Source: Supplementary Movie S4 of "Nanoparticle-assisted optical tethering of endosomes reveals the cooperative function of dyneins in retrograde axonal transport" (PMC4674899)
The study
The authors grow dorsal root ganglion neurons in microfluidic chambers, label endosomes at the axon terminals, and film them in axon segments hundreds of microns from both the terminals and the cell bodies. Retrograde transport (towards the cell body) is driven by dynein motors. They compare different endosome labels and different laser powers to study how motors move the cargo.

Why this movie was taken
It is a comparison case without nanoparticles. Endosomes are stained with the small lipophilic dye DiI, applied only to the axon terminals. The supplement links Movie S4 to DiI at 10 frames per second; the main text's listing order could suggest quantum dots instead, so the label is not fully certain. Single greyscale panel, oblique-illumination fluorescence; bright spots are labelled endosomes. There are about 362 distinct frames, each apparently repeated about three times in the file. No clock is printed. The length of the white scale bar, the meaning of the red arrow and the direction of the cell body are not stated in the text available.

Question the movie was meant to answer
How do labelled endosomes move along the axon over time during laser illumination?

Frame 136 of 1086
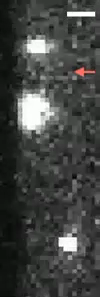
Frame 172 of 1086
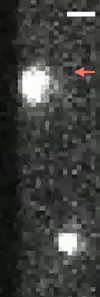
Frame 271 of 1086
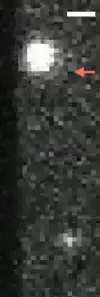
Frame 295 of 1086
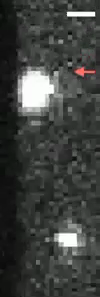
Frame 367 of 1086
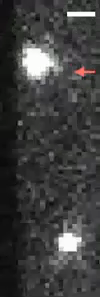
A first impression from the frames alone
Repeated advances slow and stop at nearly the same place from different starting points. Frames show: advances that start from quite different return depths fade out in a narrow zone (for example near frames 271, 403, 712, 805, 929 and 1084). The zone is narrow compared with returns of one to two and a half bars, and it hardly shifts over the movie. One run aborted well short. Inference: the limit belongs to a restraint fixed in the axon and to a repeatable motor stall force, not to random motor loss. Gradual slowing and slight late creep suit a yielding restraint better than a rigid wall. If so, the cargo works as a natural force gauge for its own motor team.

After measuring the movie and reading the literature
Tethered endosome stalls near the same place
In one filmed nerve fibre a cargo slowed and stopped in the same narrow zone in 10 of 11 attempts before sliding back, as if on an elastic leash; the paper already reports, plots and models this behaviour.

First, what went against the reading. The test that would show that the load depends on position, speed by position against speed by time since the run began, did not decide. Pooled fits lean to position, but only 5 of 12 advances are predicted better by it and the bootstrap over advances includes zero. The zone of stalls is narrower than the spread of starting points only if one aborted run is set aside (p=0.018; all runs p=0.25).

What is seen is still plain. A bright endosome advances, slows, nearly stops, falls back and tries again. Of 11 completed advances, 10 end within about 12 pixels (SD about 0.15 um), although they begin from turning points with an SD of about 0.38 um. Where an advance ends does not follow how far back it began, and no movement of the zone was detected during the film. These are numbers for one endosome.

The best explanation is a stretchy tether that loads the dynein motors until they slow and release. The slow approach, late creep and quick return fit this better than a rigid wall or a crowded patch. But this film alone does not show a tether, an anchor or a repeatable stall force. Release comes after very different times (18-92 file frames from the turning point), so chance motor loss is not ruled out as the trigger.

The same cycle appears in 3 of 4 other movies opened. The narrow zone does not generalise: it is significant in S5, not in S3, and in S6 the stalls are if anything more scattered than the returns. In S3 and S5 the zone creeps forward.

The explanation is the source paper's own. It describes gradual stall against an elastic tether, writes down the falling speed, and uses recoil as a force measure. Its Figure S5a plots this very endosome with its stall points marked; the spring evidence comes from other, iron-oxide endosomes. The paper leaves the tether's nature open. Spring-like linkage of melanosomes to microtubules was described earlier, perpendicular to the track.

One correction follows. By its match to Figure S5a this movie shows the quantum-dot endosome, not DiI, and the spot blinks off and back on. Movie S5 matches the DiI trace. So this film is not the nanoparticle-free control, although the DiI endosome in S5 also stalls and snaps back, then runs on. What is left as new is a spread figure and the label correction, so interest is low.

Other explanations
Slowing set by time since run start (motor fatigue or loss): not excluded by this film alone; it does not naturally explain why 10 of 11 ends share a zone from varied starts; about 10%. Rigid wall: less likely, since slowing begins well before the zone and creep continues; <5%. Crowded or viscous patch: could slow the cargo but gives no rapid return; <5%. Release at random times late in a saturating approach: compatible with the elastic tether and would also cluster the ends, so clustering by itself does not prove a fixed stall force. Drift or tracking error: unlikely, since 11 turning points match the authors' own plotted track (r=0.999).

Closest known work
PMC4674899 (opened, the source): same endosome, stall points and elastic-tether reading. What remains is only a stall-spread number, an inconclusive position/time test and the movie-label correction. PMC3069964 (opened by passages): melanosomes held to microtubules by a spring-like linker, measured perpendicular to the track; same idea of compliant linkage, but not stall-recoil cycles along the track in the passages read. PMC8316374 (not opened, abstract opening only): SNX19 tethers endolysosomes to ER and lowers motility; candidate tether kind only. PMC4976208 (not opened, abstract opening only): lipid droplets against an optical trap, an external load.

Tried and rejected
My first claim that position clearly beats time: withdrawn, as points within an advance are not independent and resampling by advance does not separate them. My first stall-spread values for S3, S5 and S6 missed small jumps and were replaced by a check, which weakens the repeat. Counting the film's last frame as a stall: dropped. No shift of the end zone; no duplicate frames. DiI as the label: rejected. Not run: recoil speed against stretch in this film (only every second frame is kept, and recoils last few frames); staining for ER, mitochondria, actin or microtubule ends (not possible from the film). Five literature searches found nothing nearer than the source.

